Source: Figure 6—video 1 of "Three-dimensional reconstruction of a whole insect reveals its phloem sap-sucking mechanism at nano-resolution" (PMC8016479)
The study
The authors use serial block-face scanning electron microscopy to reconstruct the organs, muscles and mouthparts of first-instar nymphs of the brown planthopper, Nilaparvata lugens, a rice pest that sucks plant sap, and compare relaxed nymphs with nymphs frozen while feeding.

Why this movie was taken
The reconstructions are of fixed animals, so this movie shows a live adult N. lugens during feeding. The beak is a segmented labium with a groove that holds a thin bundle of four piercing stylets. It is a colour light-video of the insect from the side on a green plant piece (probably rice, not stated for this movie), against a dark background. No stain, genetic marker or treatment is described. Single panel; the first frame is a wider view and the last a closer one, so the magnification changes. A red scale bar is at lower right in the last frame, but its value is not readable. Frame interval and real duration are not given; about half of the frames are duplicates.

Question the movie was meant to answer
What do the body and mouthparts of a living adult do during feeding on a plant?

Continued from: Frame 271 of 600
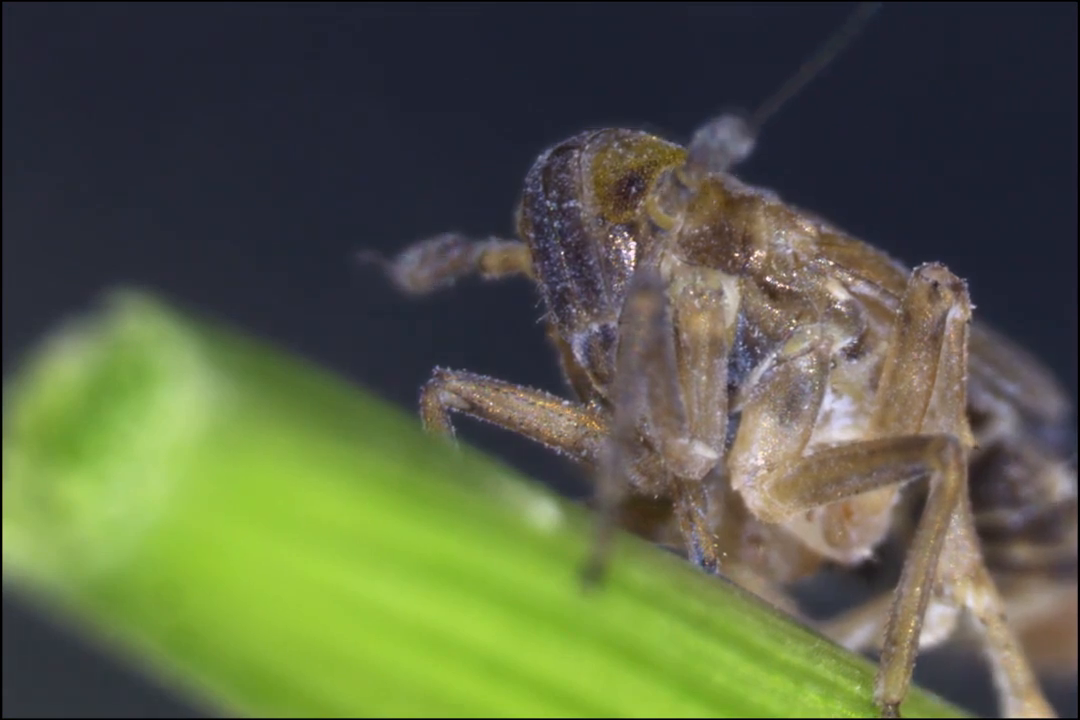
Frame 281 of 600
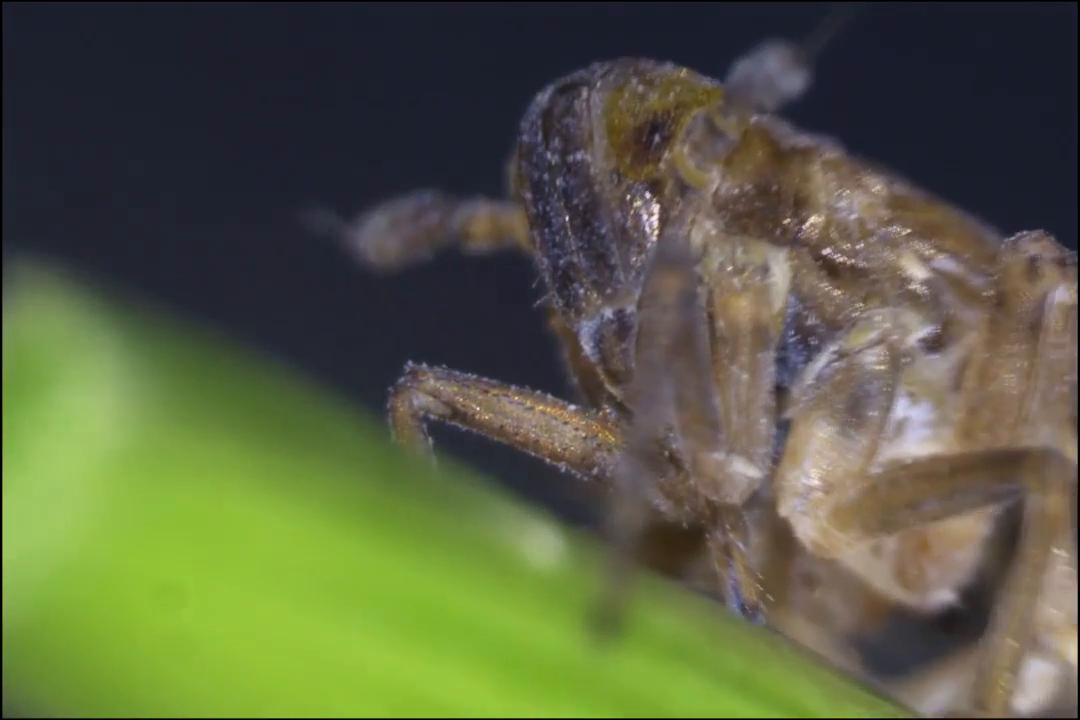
The planthopper holds its braced stance and keeps both antennae raised, so the earlier antennal lift is being maintained, not reversed. Head, antennae, leg joints and the surface beneath them enlarge by nearly the same proportion, which makes this a closer view and not a lean toward the plant. The brief doubling of the legs as the view changes is not stepping.

Focus now falls deeper, past the near middle leg and onto the short bristly part at the surface. It lies on a backward-slanting line below the narrowing face, where a labium leaving the clypeus would run, so its reading as the labial tip is stronger, although the forelegs still cover the connection. It neither bends nor shifts relative to the plant. In planthoppers generally, the labium can stay still while head muscles work the stylets inside its groove, so this stillness leaves both penetration and sap intake unresolved. The middle foot has left the view and can no longer confirm grip.

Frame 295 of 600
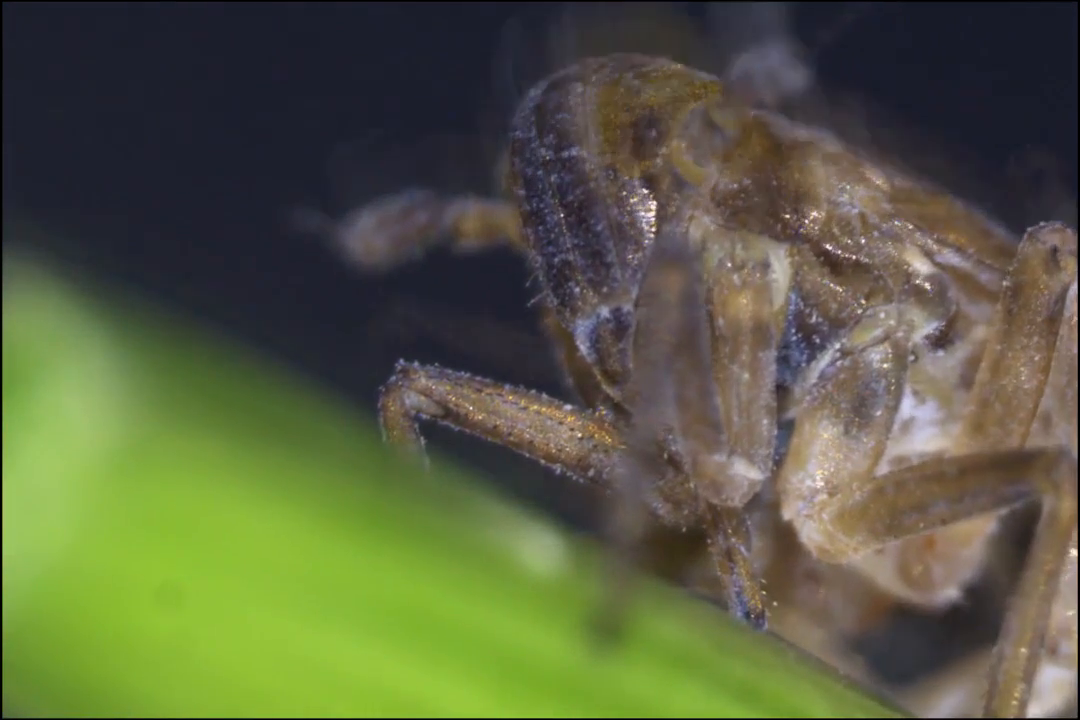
The planthopper keeps its raised stance and holds the probable labium still, its dark, bristly end meeting the plant's edge without bending or sliding. Head, antennae and leg joints keep their spacing. The hind leg only becomes clearer as the earlier blend of views ends, and the faint double outlines around the head at the close suggest another edit beginning, not a nod.

The sharper view lets me trace the legs better. One foreleg reaches forward to its own foothold, while the other appears to fold toward the viewer and come down as the blurred limb in front of the beak. The near middle leg bends backward. With both forelegs apparently accounted for, the bristly part is left with no leg to belong to, which supports reading it as the labial tip. In planthoppers generally, this tip stays outside and steadies the stylets, so a fixed tip fits ongoing feeding, but penetration and pumping remain hidden.

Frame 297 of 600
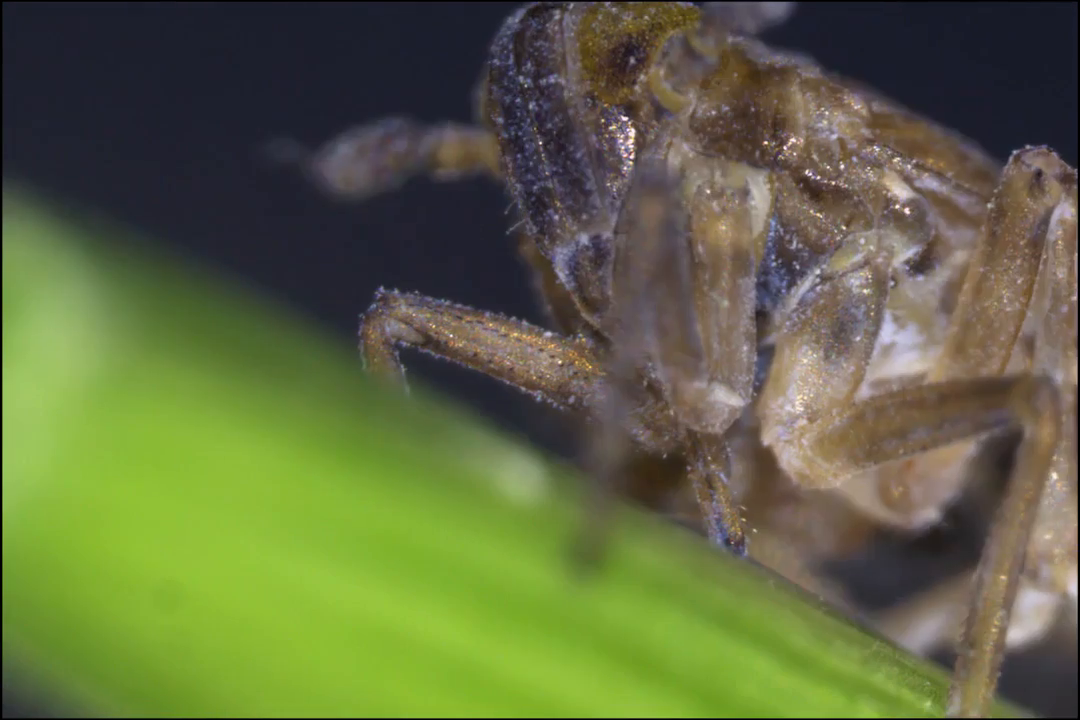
The planthopper keeps its raised stance and the probable labial tip stays where it meets the plant, with no new bend or step. The leg joints and beak tip shift by nearly the same amount as the pale bump on the plant surface, which confirms the suspected edit to a reframed view; the image then holds still. Across the edit the head sits very slightly farther forward and the forward antenna is a little lower, so the antennal lift has partly relaxed, but the cut hides how or how fast this happened.

The new framing shows more of the middle leg, whose tibia slants down across the plant's edge, although its foot is still at the limit of the view. With the reaching foreleg still holding its place in front, the legs probably carry the body's weight, leaving the labium free to guide the stylets instead of propping up the head. The nearly fixed gap between head and plant fits stylets working inside a still beak, but a simple rest would look the same, so penetration and sap intake remain unproven.

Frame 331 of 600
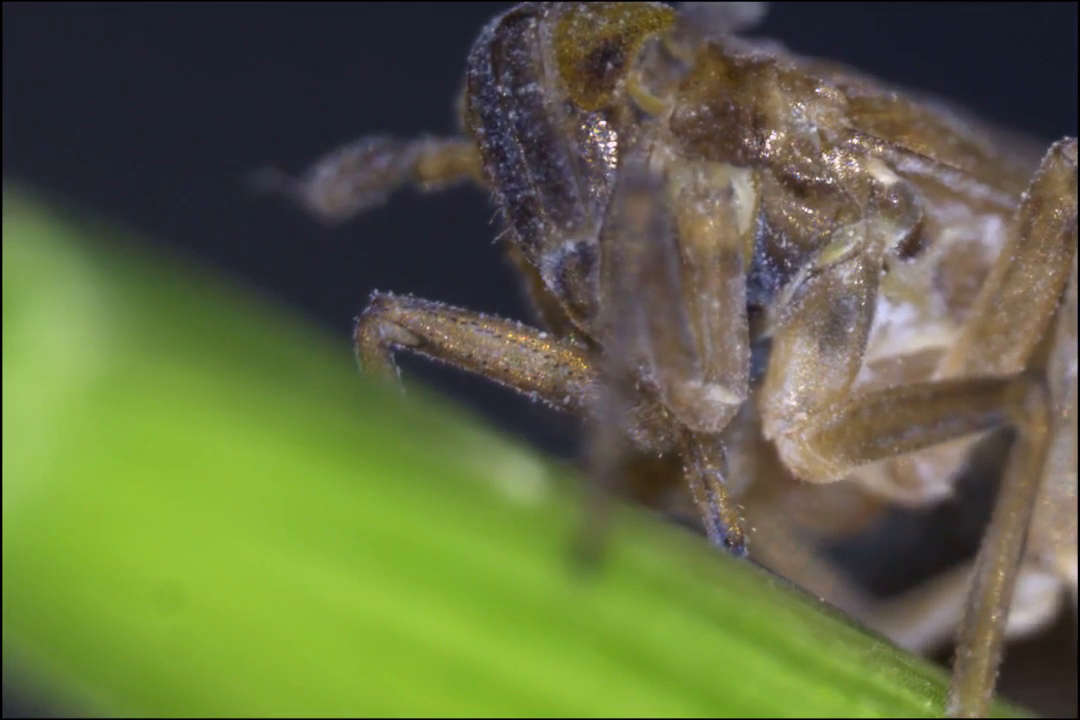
The planthopper rocks its whole body forward over its fixed feet in two quick lunges, each followed by a partial rebound. The head and eye advance early, ease back by about a third, lunge again, and ease back once more, ending clearly forward of where they began. The antenna carried with the face sinks and the abdomen's underside rises, while the labial tip and the mark on the plant stay put. Because the rear rises as the front tips, this looks like pitching of the whole body at the leg joints; a neck-driven nod alone would not explain it. The hind knee moves backward and up against the body's forward travel, so the hind leg is probably adjusting at its base too, perhaps helping to push.

The clypeus shifts forward above a nearly fixed labial tip, so the labium probably yields at its joints, although the forelegs hide its upper part. That flexibility would let the body move without dragging inserted stylets sideways. Quick lunges with slower rebounds suggest active pushes against some springiness in legs or beak, which is a guess. The tilt could aid stylet advance or simply redistribute weight; neither penetration nor sap intake is visible.

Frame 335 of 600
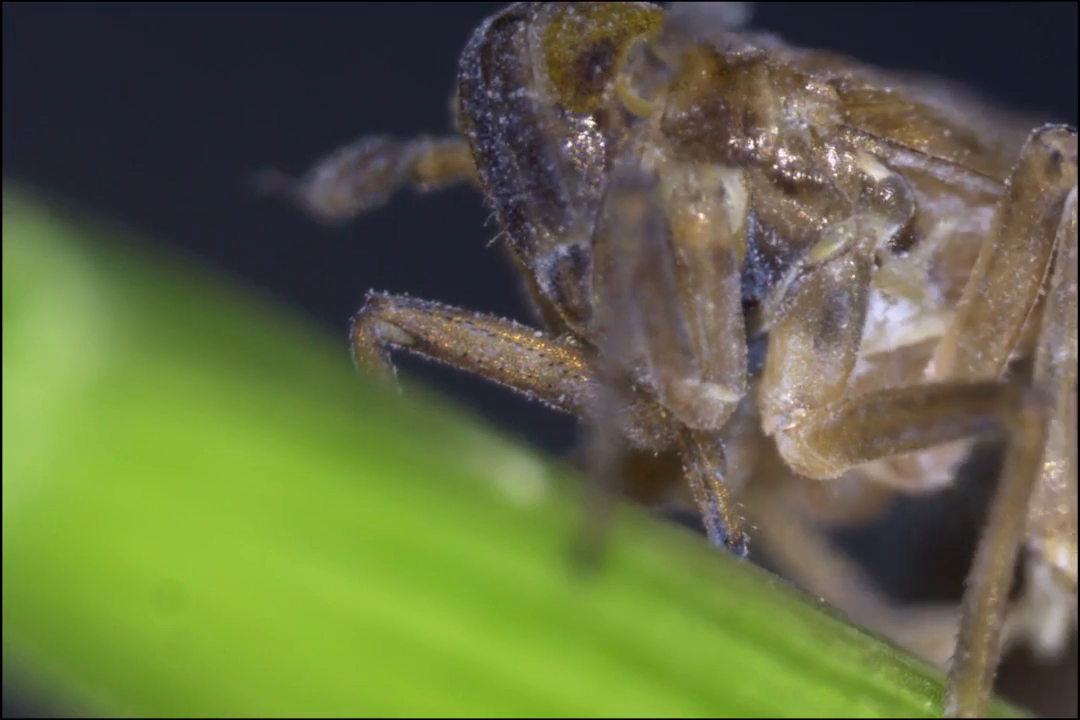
The planthopper pitches forward again in one quick, small step, then holds, so the previous rocking had paused, not finished. The head, eye and thorax advance together, the abdomen's underside lifts slightly, and the labial tip and plant mark stay fixed. The labium must still be absorbing the clypeus's small advance at its joints, though its upper part remains hidden.

The hind leg now takes part differently: its knee travels forward and up with the body, where before it moved backward against it. More of its tibia comes into view, and the pale limb parts beneath the abdomen change position more than the body does. This is probably hind-foot repositioning or extension of that leg, perhaps pushing the rear up, but the overlapping limbs prevent me from assigning the parts or confirming a step. The middle tibia stays planted as its knee dips slightly, consistent with the legs re-sharing weight. Such a shift could accompany stylet work or be purely postural; penetration and sap intake remain unseen.

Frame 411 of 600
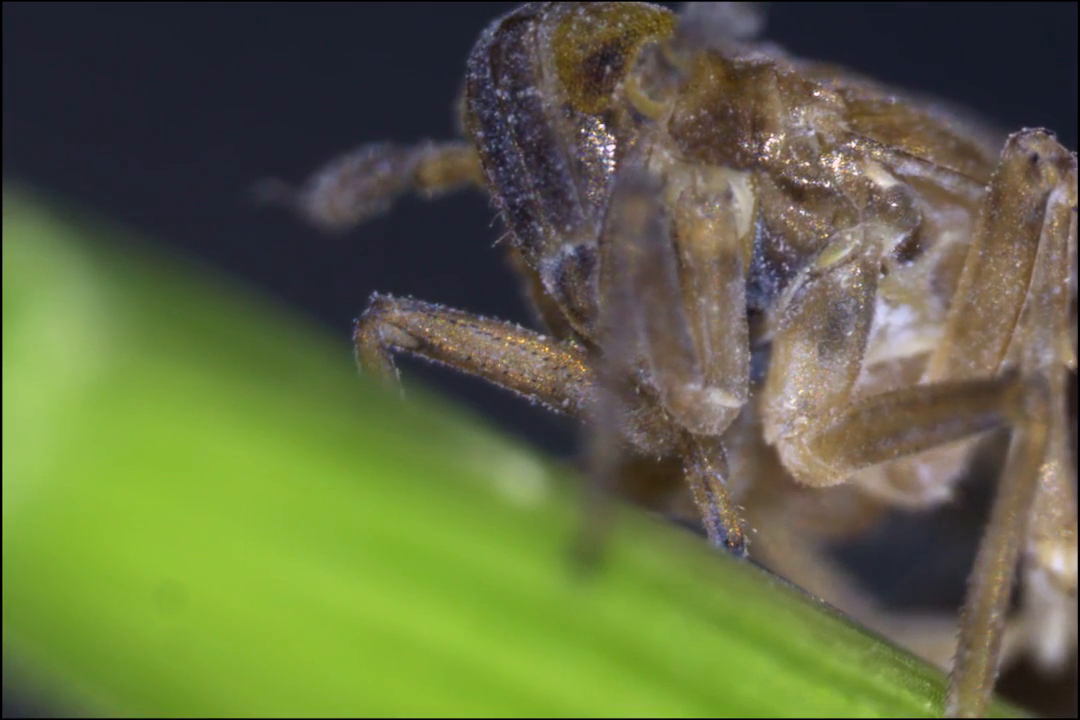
The planthopper first settles back from its forward pitch, past where that step began, and then slowly tilts forward again. The head and thorax retreat quickly at the start; over the rest of the interval they creep forward by about half that distance and sink slightly, while the abdomen's underside also goes down. The probable labial tip, the plant mark and the lower middle tibia stay put. The quick forward pitches are therefore largely undone, but a slower advance and lowering of the front end follows.

The hind knee eases forward along with this slow creep, so the hind leg is probably still moving at its base, perhaps relaxing from an earlier push. Its foot is too obscured to exclude repositioning. With front and rear now going down together, the legs probably yield a little, unlike the earlier pitching, when the rear rose.

With the tip fixed and the clypeus moving first back and then forward and down, the labium probably straightens a little and then bends again at its joints behind the forelegs. That slack could protect inserted stylets, but a lightly resting beak could behave similarly. Neither stylet movement nor sap intake is visible.

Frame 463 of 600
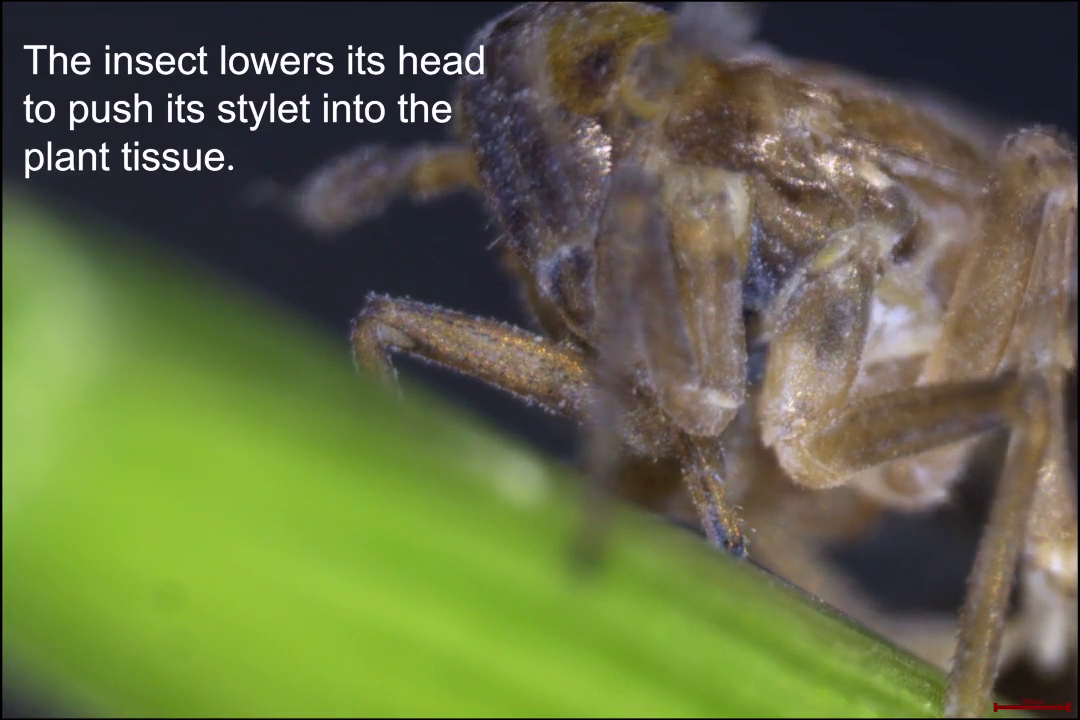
The planthopper continues its slow tilt, now so slight that it nearly holds its posture while the new caption is on screen. The face and clypeus edge a little farther forward, the clypeus also slightly down, and the probable labial tip stays on the plant. At the end the thorax, abdomen and hind leg soften and double while the plant and labial tip keep exactly their place, which looks more like the body beginning a quick movement than a change of view.

The authors' caption says the insect lowers its head to push its stylets into plant tissue. That gives weight to the earlier nods, pitches and slow creep over a fixed labial tip as part of insertion, although the settling back shows they were not one continuous descent. In hemipterans generally, protractor muscles drive the stylets while the labium grips and guides them. In the authors' animated model, lowering the head compresses the labium and protracts the stylets, so more stylet length could enter tissue. The stylets themselves remain hidden, so insertion here is the authors' interpretation, not something I can see.

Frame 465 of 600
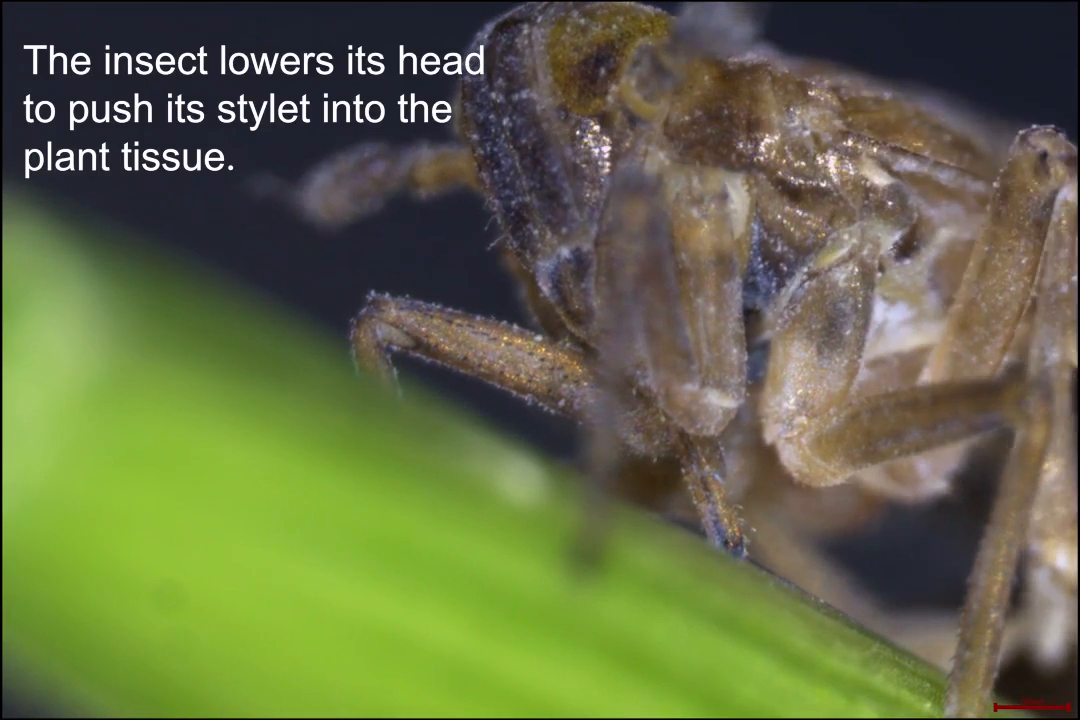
The planthopper jerks its hind body upward over this very short interval. The abdomen's underside rises and the hind knee moves backward and up, while the face advances hardly at all and the probable labial tip, the plant mark and the reaching foreleg keep their places. The softened, doubled outlines of thorax, hind leg and abdomen resolve into single edges in a slightly higher position; because nothing on the plant shifts, this is most simply a quick body movement blurred between frames, although a short cut in time cannot be excluded.

It resembles the earlier forward pitches, in which the rear rose as the front tipped, but here the rear does nearly all the moving. The hind leg probably extends or shifts at its base and lifts the rear. The fixed tip fits a labium anchored at one site, as expected if stylets are inserted, because withdrawal and re-probing would often move it. Lifting the rear could load the front of the body over the beak, or be a plain postural hitch. The pushing named in the caption is not visible here, and stylet muscles could be working unseen inside the head.

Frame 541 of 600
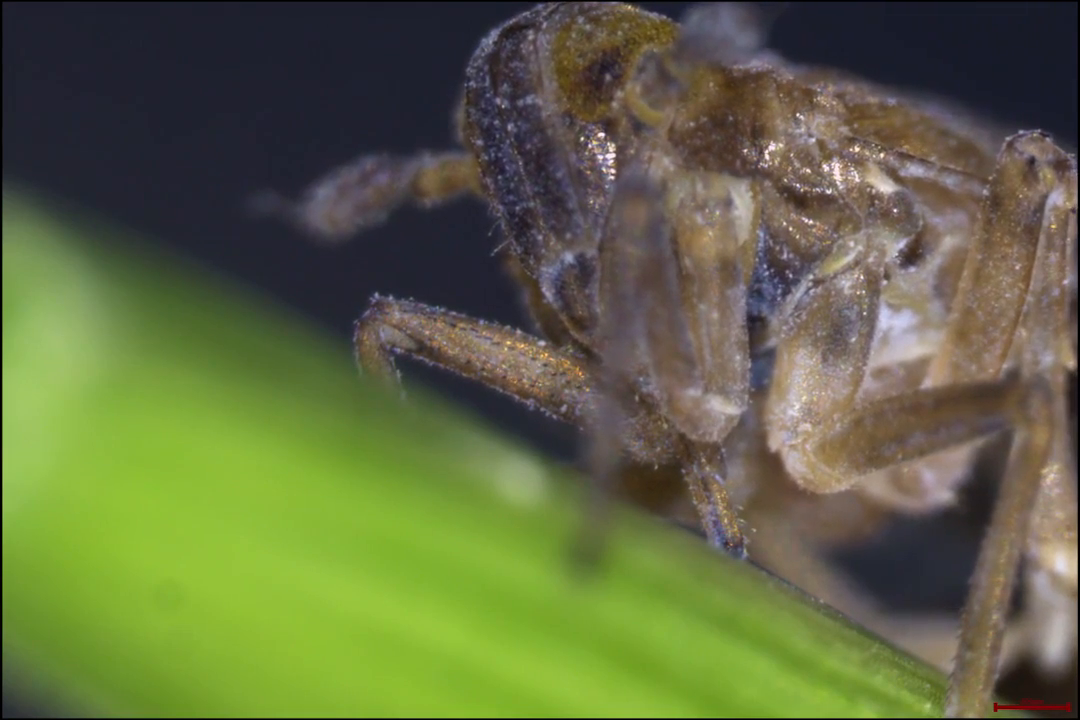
The planthopper now lowers its head slightly toward the plant over a fixed labial tip, the movement that best fits the caption. The antenna, face and clypeus sink gradually through about the first two thirds of the interval, interrupted by small quick hitches back and forward, and then hold the lower posture. The folded foreleg's joint and the middle knee sink a little too. The labial tip, plant mark and lower middle tibia stay put. The abdomen's underside and the hind knee also come down, but this mainly undoes their quick lift just before, so the net change is a lower front end. The front legs are probably flexing to let the head down, unlike the earlier pitching, when the rear rose as the head tipped forward.

Lowering the clypeus toward a fixed tip shortens the distance the labium must span, so it probably bends more at its joints behind the forelegs. That would let the stylets, which are rooted in the head, slide farther out of the labial groove. The descent is small, though, and settling of the legs could look the same; neither the bend nor stylet entry is visible.

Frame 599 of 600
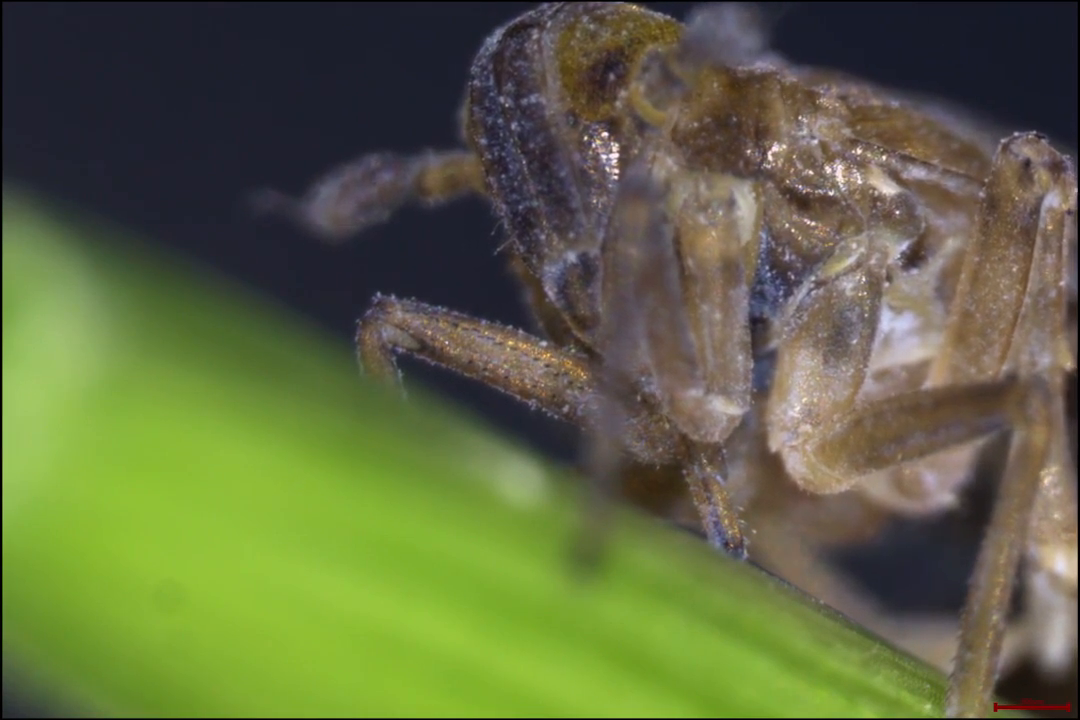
The planthopper holds the lowered posture it reached earlier, so the descent has not been undone as the forward pitches were. The head and the near folded foreleg ease back very slightly at most, while the middle knee, hind knee and abdomen's underside stay at nearly the same height, and the probable labial tip still meets the plant at the same spot.

Holding the head low would keep the labium bent and preserve any stylet length gained in the tissue. In planthoppers generally, the stylets then need only small strokes from muscles in the head to search for phloem, and sieve-tube pressure helps deliver sap once they reach it, so a still body is compatible with active feeding.

The movie therefore supports a sequence in which the labium is swung onto the plant and the front end is then let down over a fixed beak tip, a plausible aid to insertion. The fold in the labium, the stylets themselves, cibarial pumping and honeydew are never shown clearly, so penetration and sap intake remain inferred.

